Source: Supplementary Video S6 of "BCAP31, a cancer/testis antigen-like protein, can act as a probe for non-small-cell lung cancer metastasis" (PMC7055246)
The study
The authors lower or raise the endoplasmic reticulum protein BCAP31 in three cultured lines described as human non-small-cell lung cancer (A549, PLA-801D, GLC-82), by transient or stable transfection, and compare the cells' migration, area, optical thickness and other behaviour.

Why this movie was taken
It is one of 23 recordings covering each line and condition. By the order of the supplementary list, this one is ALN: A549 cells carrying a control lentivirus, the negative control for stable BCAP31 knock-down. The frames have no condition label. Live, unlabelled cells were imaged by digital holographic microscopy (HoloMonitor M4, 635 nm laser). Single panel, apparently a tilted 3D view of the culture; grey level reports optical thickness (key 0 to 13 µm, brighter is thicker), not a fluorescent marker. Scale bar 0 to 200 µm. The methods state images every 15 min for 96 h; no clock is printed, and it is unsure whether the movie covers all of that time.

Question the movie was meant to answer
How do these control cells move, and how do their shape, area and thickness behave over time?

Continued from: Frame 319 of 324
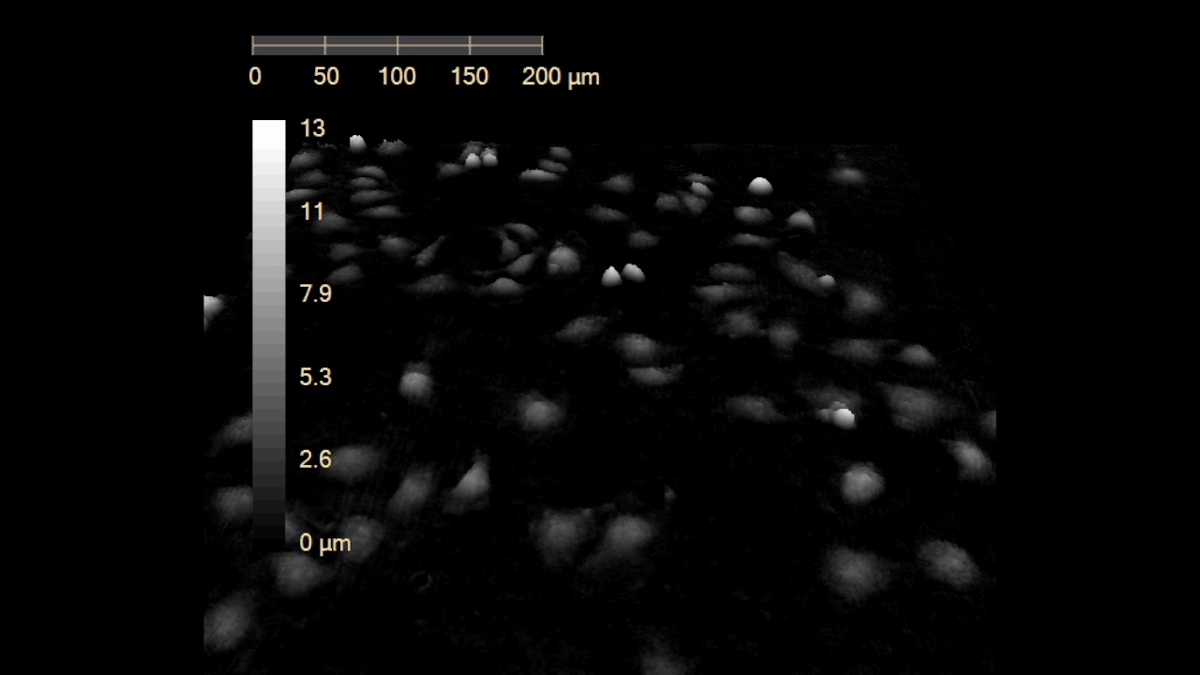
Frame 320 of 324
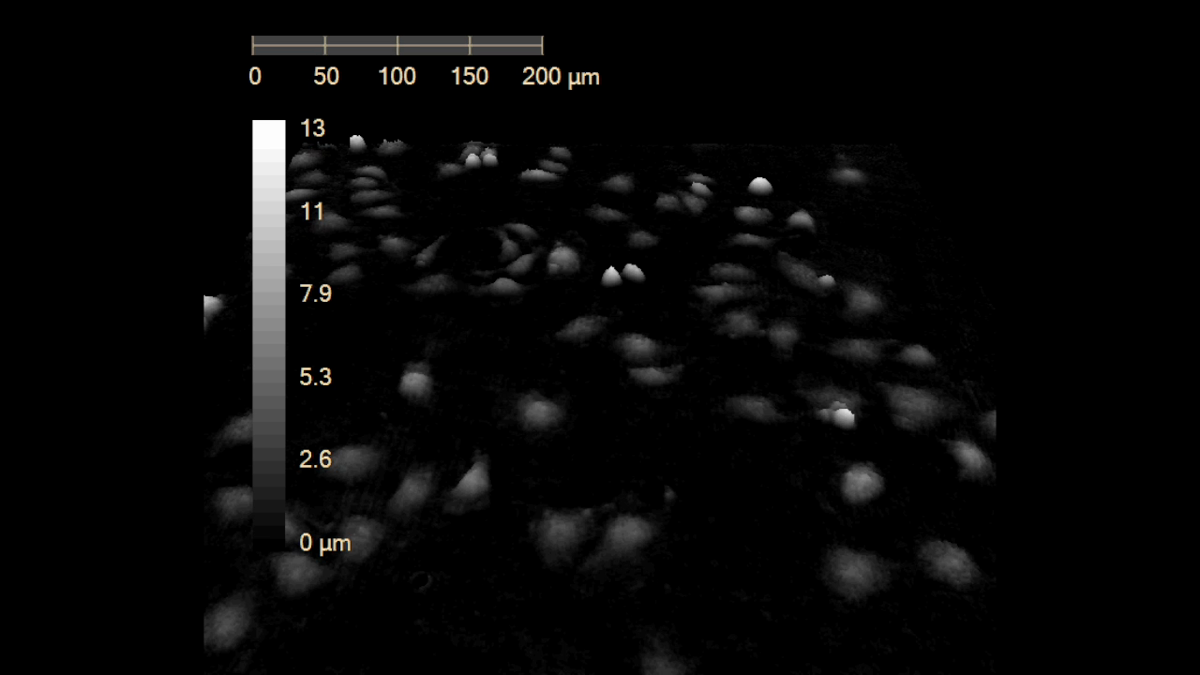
The cells show no visible change over this single frame, which most likely repeats the previous image, so it says nothing about how long any state lasts. The newest daughters behind the central group are still thick and slightly apart, and the dome farther back has not cleaved, so its mitotic entry remains probable rather than shown. The persistently thick cell is still lobed above its low neighbour, and its viability and attachment stay unresolved.

The culture is therefore held in a mixed state: a few compact, thick cells, some of them newly divided, among many lower, spread cells that are probably in interphase. That mixture fits the unsynchronised division seen throughout, with each cell rounding and re-spreading on its own schedule.

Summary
A549 cells crawl by coupling actin-driven protrusion and integrin adhesion to actomyosin retraction; mitosis interrupts this by trading spread area for height. These mechanisms are known from other work; the movie shows only the shape changes. Times are frame numbers. The file holds 54 distinct images, each shown for six frames, with no clock.

At frame 1 the culture is sparse and mostly spread. One cell divides at the left rear by frame 7 and the nearest cell by frame 31, and divisions recur in the central, rear, far and left groups through about frame 217. Around frames 223–265 crawling and contact remodelling dominate, without clear cleavage; division resumes by frame 277 and continues to frame 319. Most clear divisions follow one order: a low cell domes, splits into two thick bodies, then the daughters flatten, often out of step. By frame 320 countable cells have risen from about 45 to about 72, through division and probably some immigration, yet the culture stays a loose scatter with free substrate.

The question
The movie answers this partly. The control cells move individually, and many merely change shape in place. The clearest travellers are two cells leaving the crowded far-left group for open space, each behind a thin ruffling lamella: a low one (frames 145–301) and a domed one that stalls and turns after about frame 271. Two isolated cells in front move far less. Contacts form and break readily (frames 91–145, 259–277). Shape alternates between compact and elongated, as in the nearest early daughter (frames 73–181). Area and thickness generally trade off: cells round and thicken at mitosis, then flatten (frames 19–55, 193–223, 277–319). The typical cell peak stays near 4 µm on the thickness key from start to finish, so the population neither flattens nor thickens steadily.

Perspective, clipping and the missing clock prevent reliable speeds, areas or durations. Consecutive 15-min images would span only about 13 h, not 96 h. A dividing cell appears as a single sphere in only one or two images, and mitosis averages about 45 min in other cell lines (PMC5077699), so images are probably tens of minutes apart. Nothing in this control recording alone shows what BCAP31 does.

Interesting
A very thick cell persists through all 54 images, peaking at roughly 10–13 µm on the key, without a visible division or lasting spread, while its peak shifts over a low neighbour. It may be perched on that neighbour, arrested or dying, and phase errors may exaggerate its jagged peaks. Another A549 control recording of this study also contains a compact, thick body that stays to the end, so the state is not unique to this culture. Persistence is fairly certain, the cause is not. Confocal stacks with membrane and viability dyes, plus paxillin staining, would test it.

Sister cells often re-spread out of step (frames 79, 163, 211), but one pair did so nearly together (frame 295–301). Unequal inheritance of adhesion or cortical components, or local contacts, could explain this. I am confident of the asymmetry, not its cause. Tracking many pairs with paxillin and myosin reporters would help.

A rounded cell right of the rear group became lobed, then left two unequal bodies (frames 163–241), possibly an asymmetric, blebbing mitosis or a near-failed one. My confidence is low; imaging labelled histone with a caspase reporter would show whether chromosomes segregated.

